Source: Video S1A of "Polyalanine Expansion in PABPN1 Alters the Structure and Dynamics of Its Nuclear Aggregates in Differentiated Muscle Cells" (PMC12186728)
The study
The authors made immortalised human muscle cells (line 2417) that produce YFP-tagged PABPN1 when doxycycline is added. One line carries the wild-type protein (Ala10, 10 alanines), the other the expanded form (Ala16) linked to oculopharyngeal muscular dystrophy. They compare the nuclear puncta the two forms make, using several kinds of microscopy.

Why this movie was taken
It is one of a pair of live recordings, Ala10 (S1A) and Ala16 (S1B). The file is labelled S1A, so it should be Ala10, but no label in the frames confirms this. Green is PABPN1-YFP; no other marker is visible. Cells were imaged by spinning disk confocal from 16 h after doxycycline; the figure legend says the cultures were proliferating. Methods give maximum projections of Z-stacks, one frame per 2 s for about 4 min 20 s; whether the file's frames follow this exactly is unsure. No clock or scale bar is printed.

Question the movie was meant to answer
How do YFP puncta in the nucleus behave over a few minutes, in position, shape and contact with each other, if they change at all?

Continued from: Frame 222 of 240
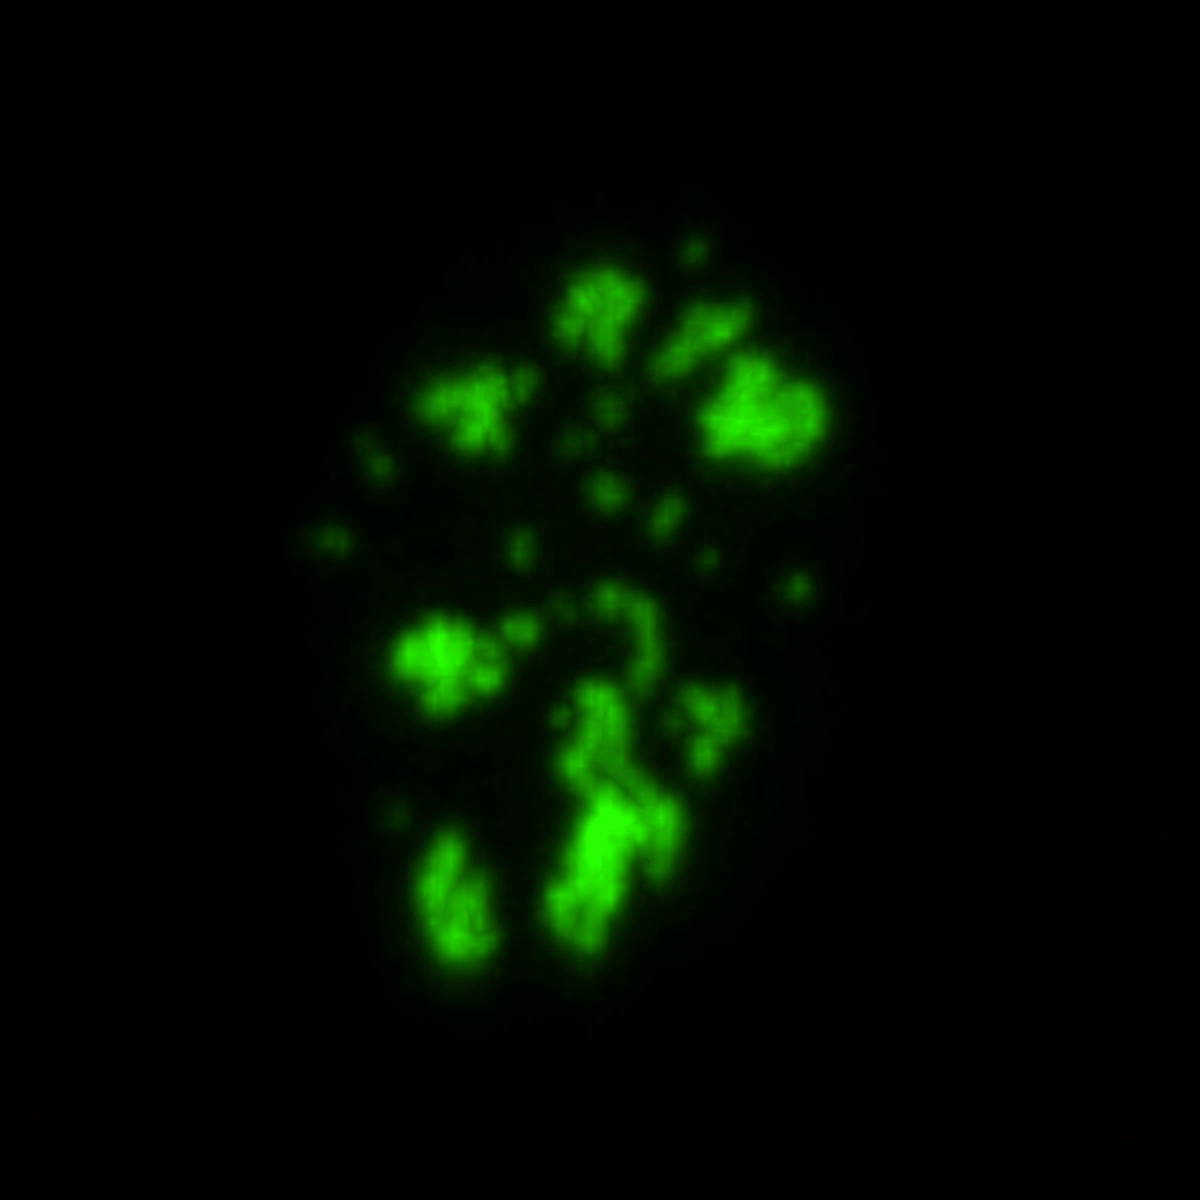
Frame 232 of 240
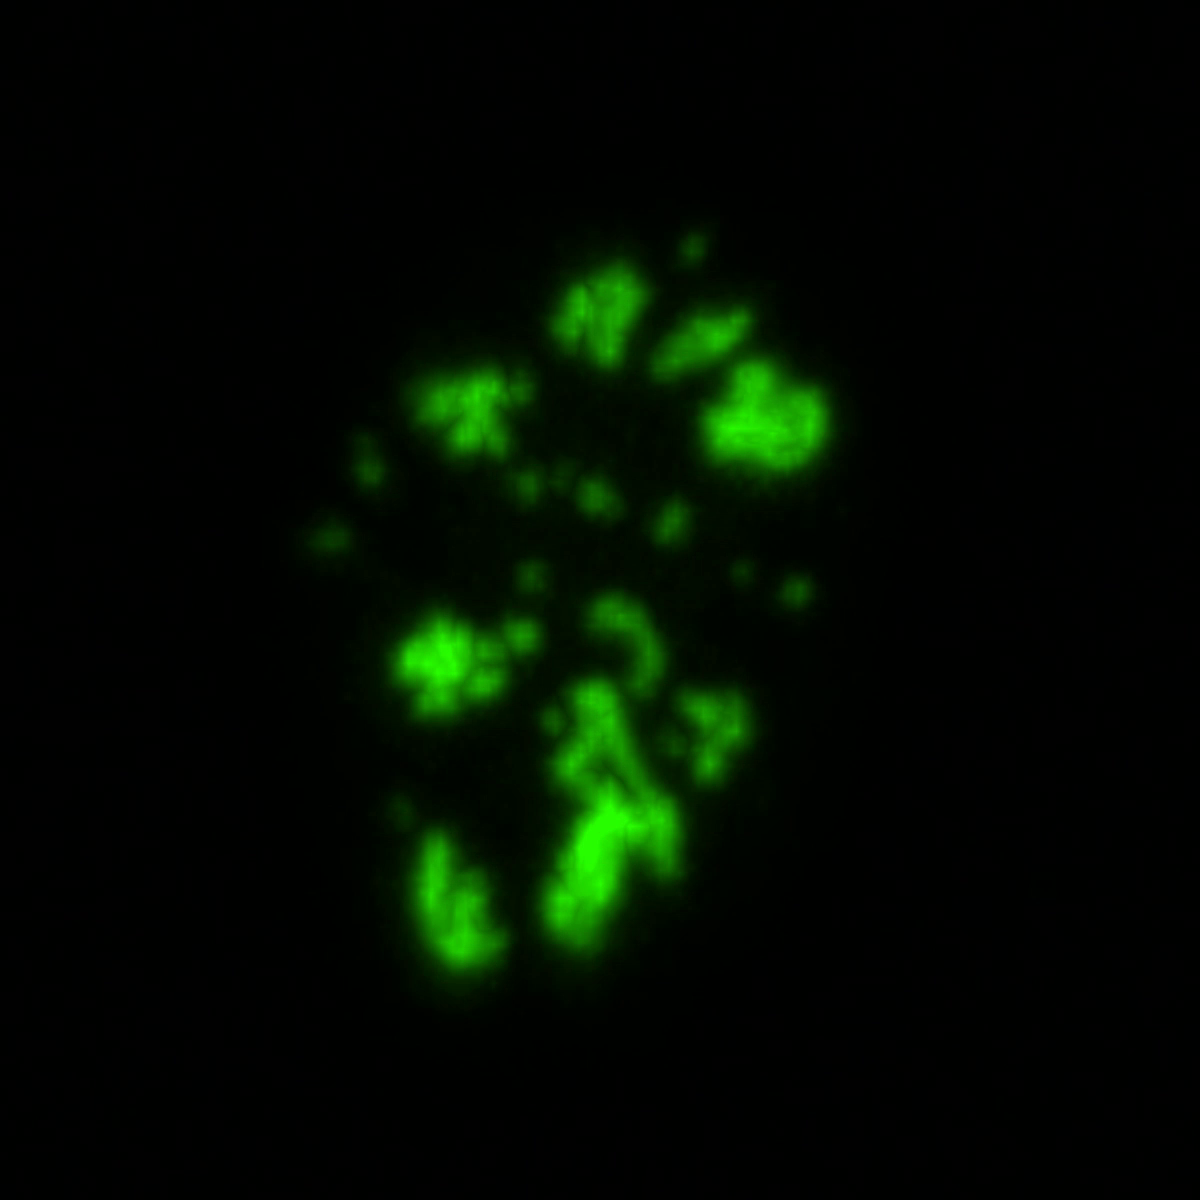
The roaming PABPN1 puncta complete another cycle of gathering and parting. Those on the poleward side of the oval punctum crowd into one lumpy group, spread out within a few frames, then drift back until some press against the oval, and finally stand beside it as separate bodies. The punctum near the curved body's tip leaves without being absorbed and probably accounts for a faint body that then appears in the interior. Two other faint puncta move within small spaces: one beside the rod shifts toward an edge punctum, the other wanders between the branched cluster and its neighbour. Both fit confined diffusion between chromatin and larger bodies.

After that tip contact ends, the curved body's free end still pinches into a bead on a thin neck, then rejoins as a smooth arc, so some segmentation belongs to the body itself. The branched cluster's slit opens into a long gap, bounded by the surviving strand to the side arm, again suggesting persistent, flexible links.

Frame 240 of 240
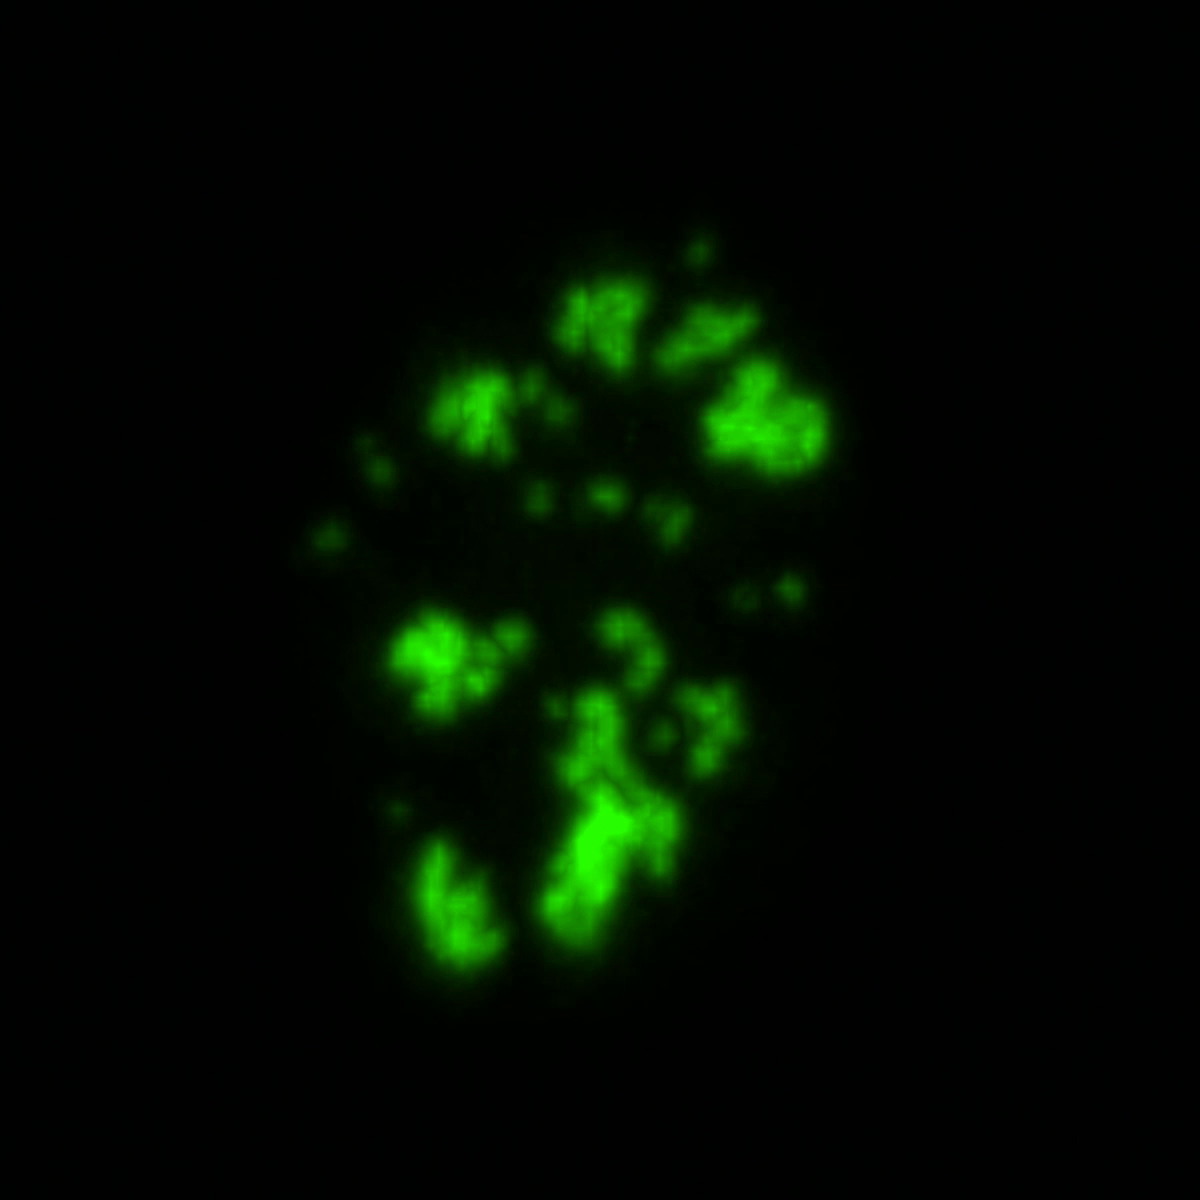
The PABPN1 bodies end much as they began: anchored clusters that keep reshaping, and small puncta that roam among them without visible lasting fusion. The faint punctum from the central nucleus moves poleward into the interior group in short steps that can be followed from image to image. A roamer merges briefly with the oval's outline, and the oval then stands alone again. Another faint body now rests against the rod, and one appears beside the X-shaped cluster's resident, probably a roamer from the group, although its path cannot be followed.

The X-shaped cluster draws in its long arm abruptly at the end, much as it did earlier, while the branched cluster's long gap shrinks to a short slit near the side arm. The curved body hooks, shortens and opens into a beaded arc. The big lobed cluster's notch almost fills, then reopens slightly, leaving the cluster more compact than in the first half of the recording. Over these minutes, flexibly linked or gel-like bodies confined by chromatin fit better than freely coalescing droplets or rigid aggregates, with slow viscous relaxation possible in that one cluster. Shape alone cannot reveal how quickly PABPN1 molecules exchange.

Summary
PABPN1 binds poly(A) tails in the nucleus. Here the overexpressed YFP-tagged protein gathers into bodies of two kinds. The 240 frames hold only 115 distinct images, nearly all shown twice, so at 2 s each the file covers about 3 min 50 s; the times below use that.

Small, faint puncta roam the nuclear interior, probably by confined diffusion between chromatin and larger bodies. They crowd by about 22 s (frame 24), scatter by 38 s (frame 41), and keep meeting and parting to the end. Equally small puncta, including the oval, the rod and several at the nuclear edge, stay near their places.

Large clusters remain anchored but flex. The branched cluster opens and narrows slits around surviving junctions, and the curved body hooks and straightens. The big edge cluster is the exception to full reversibility: its notch gapes most around frames 96 to 112, is shallow by about 2 min 20 s (frame 148), and stays shallow apart from flicker. Cluster layout at the end closely matches the start, with no obvious net growth; total signal falls about 9%, probably by bleaching.

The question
The movie answers this partly. Puncta are dynamic over minutes: small ones change position (frames 1, 60, 138, 240), while large ones hold position and change shape, mostly reversibly (188 to 240 for the curved body). Contacts are frequent but usually brief. The oval and a roamer close up and separate by frame 188, and apparent single puncta resolve into pairs by 222. I saw no demonstrable lasting fusion. The compaction of one cluster could be slow relaxation or a turn in depth.

Projection hides depth, so contact, merging and some shape changes could be overlap or tilting. Roamers rearrange between successive images, so identities are lost, and one that moves during a stack may be counted twice. One nucleus, presumably Ala10, cannot represent the line. The companion file labelled Ala16 shows a nucleus with many more small puncta in clusters that also hold their layout, but one nucleus each is no comparison. Molecular exchange was not measured; in C2C12 muscle cells, related wild-type and expanded (17-alanine) proteins both recover quickly after bleaching (PMC10403730), so slow fusion need not mean slow exchange.

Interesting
1. Puncta of similar size differ in mobility: the oval and rod stay while neighbours roam. Tethers to chromatin or transcripts could hold them. The difference is fairly certain, its cause is not. Fast three-dimensional tracking with labelled chromatin, before and after transcription inhibition, would test this.

2. Clusters flex at lasting junctions without visible coarsening, and only one becomes more compact. This could mean gel-like subunits or arrested coalescence, perhaps scaffolded by poly(A) RNA or hindered by chromatin, which slows the merging of nucleoli in simulations (PMC8613291). Confidence is moderate because tilting could contribute. Photobleaching half a cluster, fast volumetric super-resolution, and speckle-marker staining with oligo(dT) FISH would separate exchange, shape and composition; recording for hours would reveal slow fusion.

3. The area between the branched cluster, the side-chain cluster and the cluster nearest the adjacent pole stays almost empty (frames 1 to 240), apart from a faint punctum toward the nuclear edge, one at the branched cluster's flank, and another that skirts the side-chain cluster's margin around frames 123 to 131. A nucleolus or dense chromatin might exclude PABPN1 bodies there. The gap is clear in projection, but its identity is a guess. Live nucleolar and DNA markers would identify it.

